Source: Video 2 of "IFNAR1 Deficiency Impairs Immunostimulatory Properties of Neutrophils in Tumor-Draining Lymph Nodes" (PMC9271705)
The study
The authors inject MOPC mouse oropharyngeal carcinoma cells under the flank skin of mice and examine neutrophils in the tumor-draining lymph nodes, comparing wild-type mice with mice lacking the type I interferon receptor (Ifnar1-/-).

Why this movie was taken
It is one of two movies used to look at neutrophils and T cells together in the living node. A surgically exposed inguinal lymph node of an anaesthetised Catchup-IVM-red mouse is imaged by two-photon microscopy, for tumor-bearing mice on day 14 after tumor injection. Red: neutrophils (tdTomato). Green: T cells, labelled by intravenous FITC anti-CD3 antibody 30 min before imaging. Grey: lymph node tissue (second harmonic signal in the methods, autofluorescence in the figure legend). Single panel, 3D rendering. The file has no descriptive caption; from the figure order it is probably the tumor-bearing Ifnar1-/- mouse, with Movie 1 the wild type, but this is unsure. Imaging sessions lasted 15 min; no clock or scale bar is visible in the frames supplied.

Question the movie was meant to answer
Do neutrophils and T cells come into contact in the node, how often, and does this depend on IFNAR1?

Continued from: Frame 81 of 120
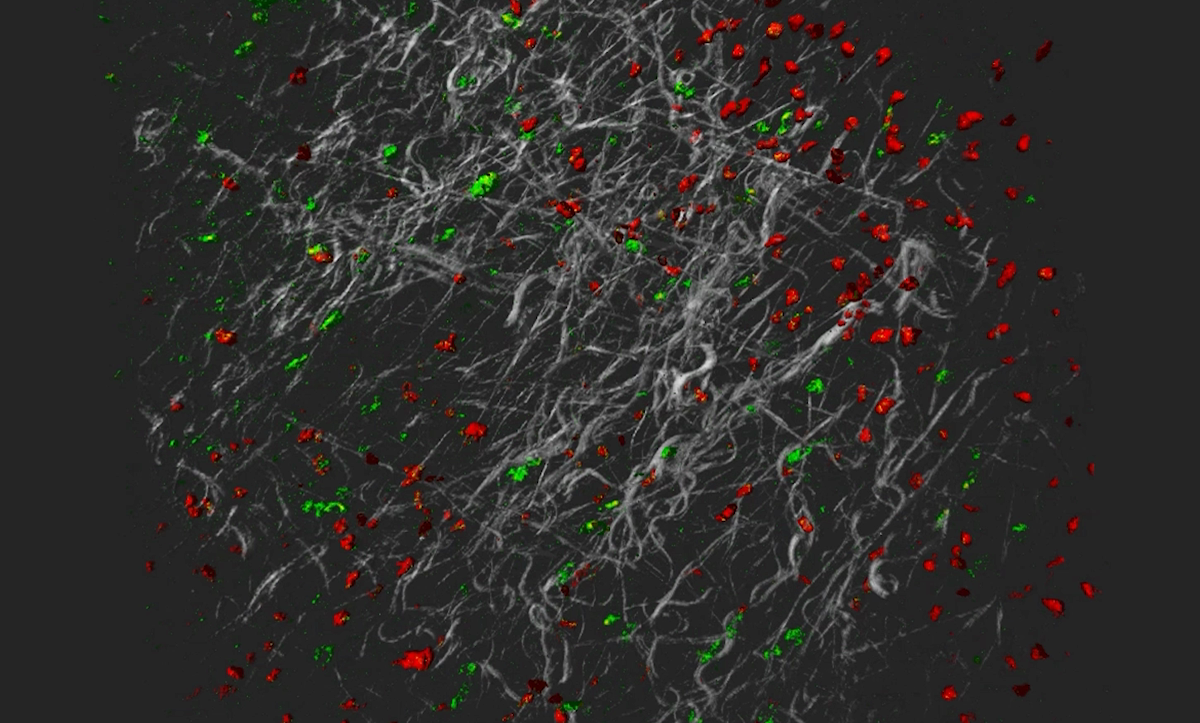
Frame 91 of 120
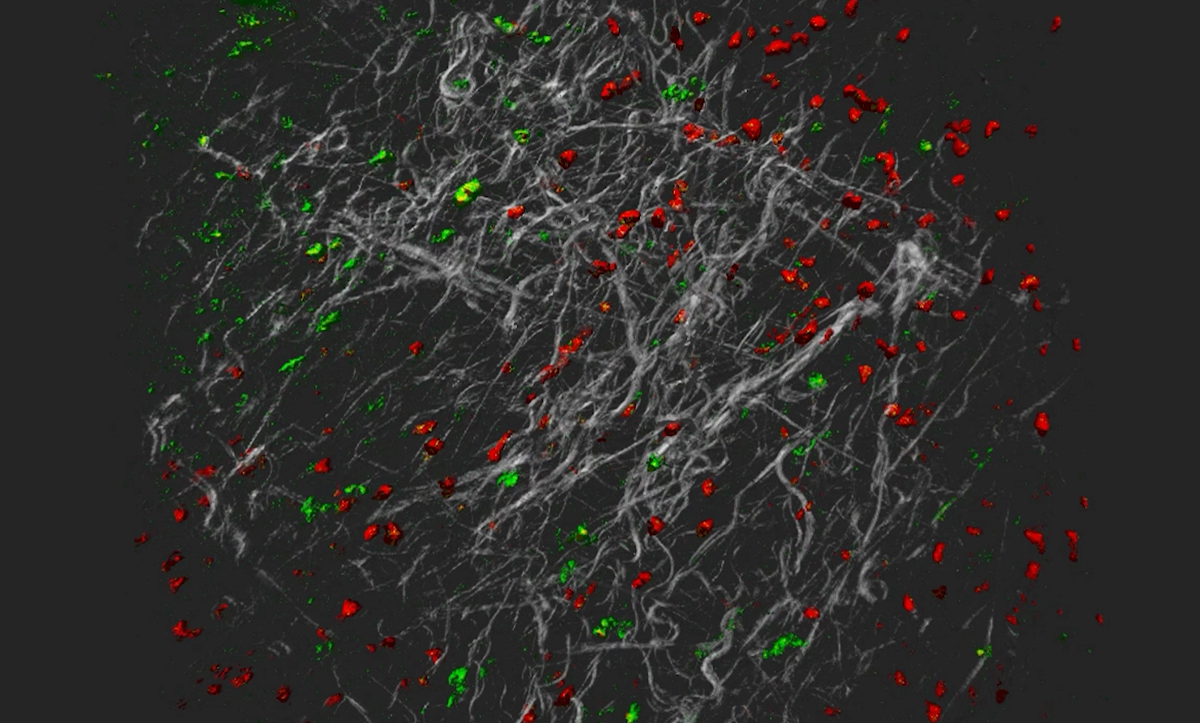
The neutrophil gathering at the end of the thick bundle has loosened. One rounded cell remains near the tip, and several others, some elongated, now lie along the bundle's flank, roughly parallel to it. Neutrophils may have crawled out along the fibres, but no cell can be followed between these volumes. A similar fibre-aligned row has appeared nearer the centre. The bundle now shows over a longer stretch and the coiled fibre has gone, so a depth shift could also have changed which neutrophils are visible.

Anti-CD3-labelled bodies still hold their places, including the one just below the thick bundle. In the left upper tissue, one such body that had a neutrophil against it is now almost alone, consistent with a separation. Hardly any of the larger labelled bodies has a clearly separate neutrophil pressed to its edge. The long-followed body stays anchored and its core again shows mixed signal, as strong as in frame 51. The fibres and labelled bodies also resemble that volume more than the two in between, so the imaged depth has probably returned. A mixed core moving in and out of view, as in a macrophage or autofluorescent cell, explains this better than a returning neutrophil.

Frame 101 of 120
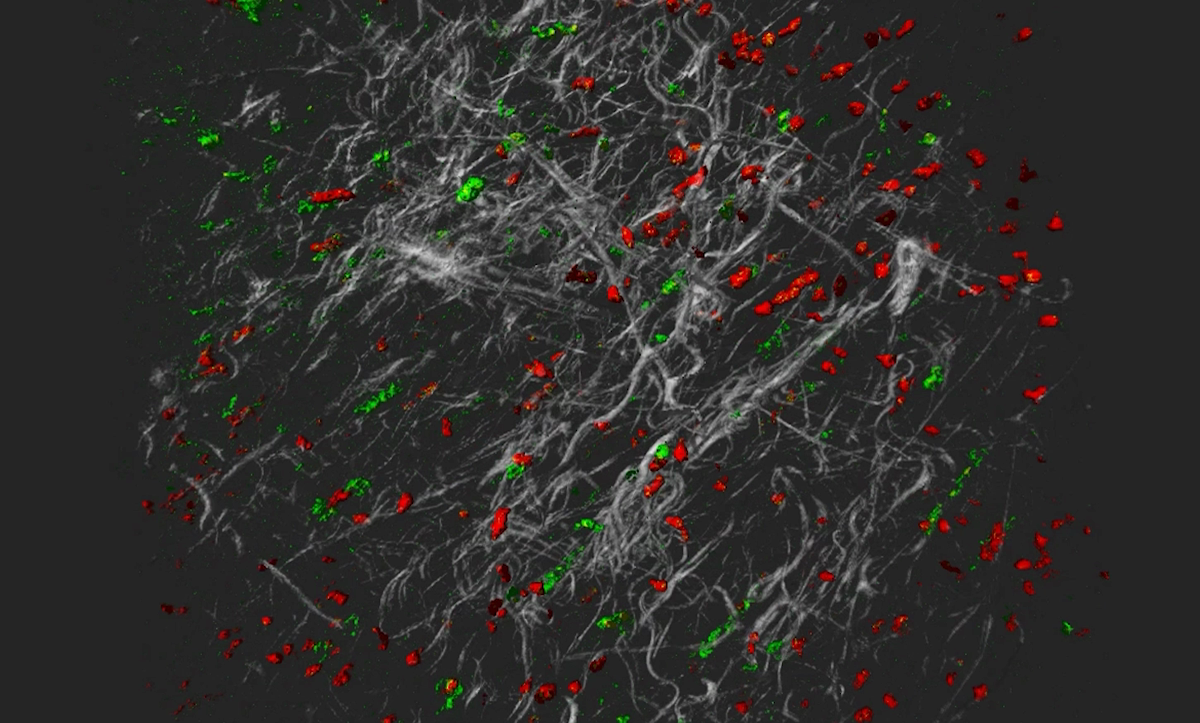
Neutrophils again lie beside anti-CD3-labelled bodies that hardly move. Near the centre, the labelled body that stood alone now has a neutrophil pressed against its upper side. The next one, beside the lower end of the thick bundle, has shifted only slightly but is now flanked by at least two neutrophils, with a third just below. Because both bodies were already visible, the neutrophils may have crawled up to them, although newly visible straight strands show that the imaged depth shifted again. Overall, about a quarter of the larger labelled bodies have a neutrophil at their edge, after almost none in the previous volume. Scattering the neutrophils at random would give about a fifth, so this rise does not show that the cells seek each other.

The neutrophils along the thick bundle's flank have given way to an elongated, joined row lying off it but still parallel, and the fibre-aligned row nearer the centre has shortened. This fits crawling along a shared tissue axis, with short-lived files.

The long-followed body is anchored but has lost nearly all its mixed signal. Its repeated loss and return could reflect visiting neutrophils or a core moving in and out of view, so that overlap alone is weak evidence of contact.

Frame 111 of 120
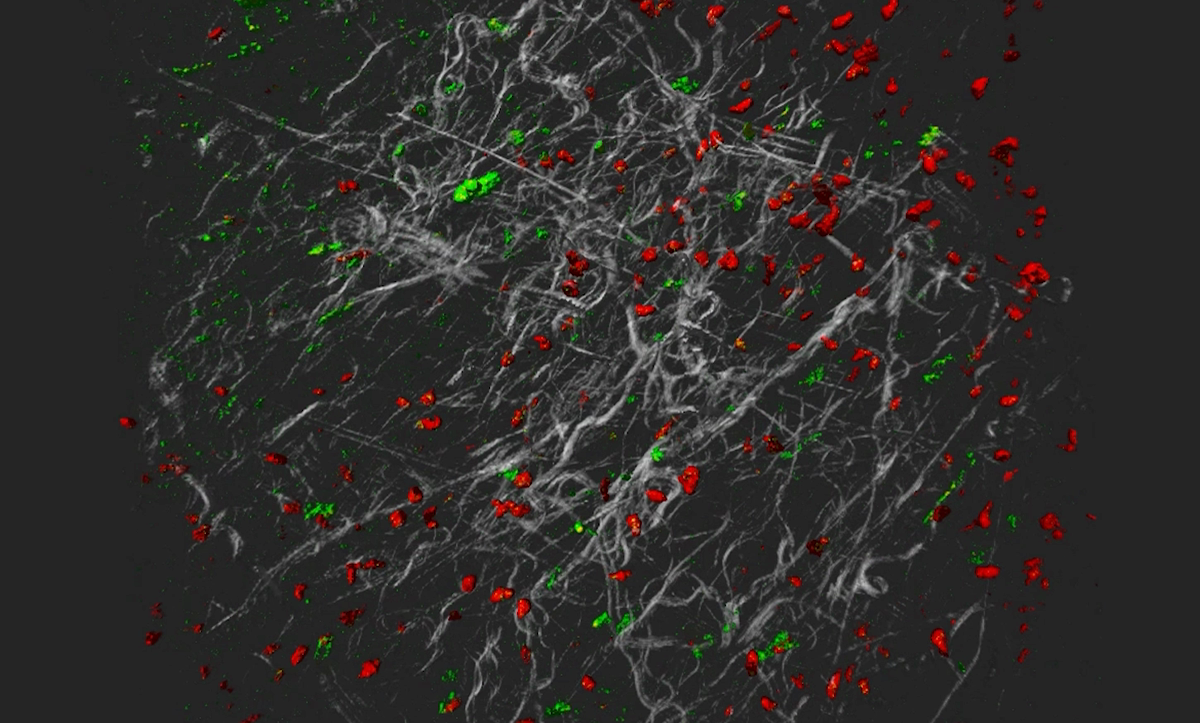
Neutrophils are parting from some anchored anti-CD3-labelled bodies while staying with others. Beside the lower end of the thick bundle, the labelled body holds its place but its close flanking is gone, and a neutrophil now lies clear of it on the lower side. At the lower left, the neutrophil overlap has gone, although a neutrophil sits close by. The smaller labelled body nearer the centre still touches a neutrophil, now more to its side, so associations seem to vary in length, or another neutrophil has taken the place.

The joined neutrophil row has broken up, and a compact group has appeared among straight strands in the upper cortex. Neutrophil positions match little better than chance between these volumes, so whether the row's cells, nearby cells or a depth shift supplied the group cannot be told.

The brightest labelled body, in the upper left, has lengthened by about 60% without leaving its place, and now looks two-lobed. A second lobe also appeared at frame 21, so a second cell or part coming into view alongside is as likely as a T cell stretching. It still carries very little mixed signal.

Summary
The tumor-draining node holds many neutrophils, about 130–170 bodies in view with no steady rise or fall, within a collagen-rich region, probably the capsule or outer cortex. The movie consists of only twelve recorded volumes, each held for ten frames. If they were evenly spread over 15 min they would be about 1.25 min apart, but even spacing is doubtful. Through frame 31, about half of the neutrophils lay within one cell length of an earlier neutrophil (about 15% by chance), so they moved in slow, local steps. From frame 41, their positions matched only a little better than chance, although fibres and T-cell-marked bodies carried over. Neutrophils sped up, or the gaps between volumes grew. Elongated neutrophils lay mostly parallel to the fibres, more strongly early on. Loose rows (frames 11–21) and a gathering at the thick bundle's tip, building at frame 71, densest at frame 81 and loosened by frame 91, were transient.

Many anti-CD3-labelled bodies stayed nearly fixed: 35–65% of the larger ones reappeared in place in each next volume. The brightest lasted throughout. Its mixed signal was strong to frame 51, persisted at frame 61, dropped at frame 71, returned at frame 91 and was lost again; the body lengthened at frame 111. The depth moved back and forth and the view drifted sideways by between one and two neutrophil lengths, so some arrivals and departures are uncertain.

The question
The movie answers this partly. Neutrophils lie close enough to anti-CD3-labelled bodies to suggest contact, as near the edge at frame 31, alone again by frame 41, and beside fixed bodies at frame 101. But across the movie only about 13% of the larger labelled bodies had a neutrophil at their edge, no more than the 18% expected if neutrophils were displaced at random. Overlaid cells are undercounted and depth is flattened, so contacts are neither proven nor excluded; selective attraction is not shown. In bacterial-particle-immunised nodes, neutrophil contacts with CD4 T cells were transient [PMC4401519], which would fit the partner changes here. Contact duration cannot be measured because neutrophils cannot be followed after frame 31.

IFNAR1 dependence is not answered. The companion movie, probably wild type, shows far fewer neutrophils (about 25–45 bodies) and neighbouring pairs that are likewise no commoner than chance. These are single fields with unsure genotypes and different tissue, so the contrast is not an IFNAR1 effect. Nothing here shows T-cell activation or suppression.

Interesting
Many anti-CD3-labelled bodies barely move, unlike typical node T cells, which crawl at over 10 µm/min [PMC4865483]. The largest span two to four neutrophil lengths, too wide for one T cell. They could be clustered or arrested T cells, or macrophages and dendritic cells that captured antibody. Immobility is fairly certain; the cause is not. Genetically labelled T cells, a macrophage marker and isotype-control antibody would separate these.

The brightest body's mixed signal returned at frame 91, when the fibres and labelled bodies again resembled frame 51. That favours a mixed core moving in and out of view over visiting neutrophils. The companion movie also holds immobile double-signal bodies that last through it, so macrophages with captured material or autofluorescence are strong candidates. Confidence is moderate. Imaging an unlabelled mouse and adding macrophage markers could test it.

The loss of neutrophil continuity after the first few volumes also occurs in the companion movie, slightly earlier, and sideways drift per volume tends to be larger afterwards in both. Uneven volume spacing is therefore a likely explanation, though a real rise in motility is possible; the recorded time stamps would decide.

Neutrophils are denser toward the thick-bundle side, whereas labelled T cells are relatively common on the opposite side. Separate niches or entry routes could limit encounters; in other work, lymph-derived neutrophils stay mainly in the subcapsular and medullary sinuses [PMC8231499]. The unequal distribution is moderately certain, though uneven depth or antibody access could create it. Vessel and lymphatic labelling and whole-node clearing would test this.

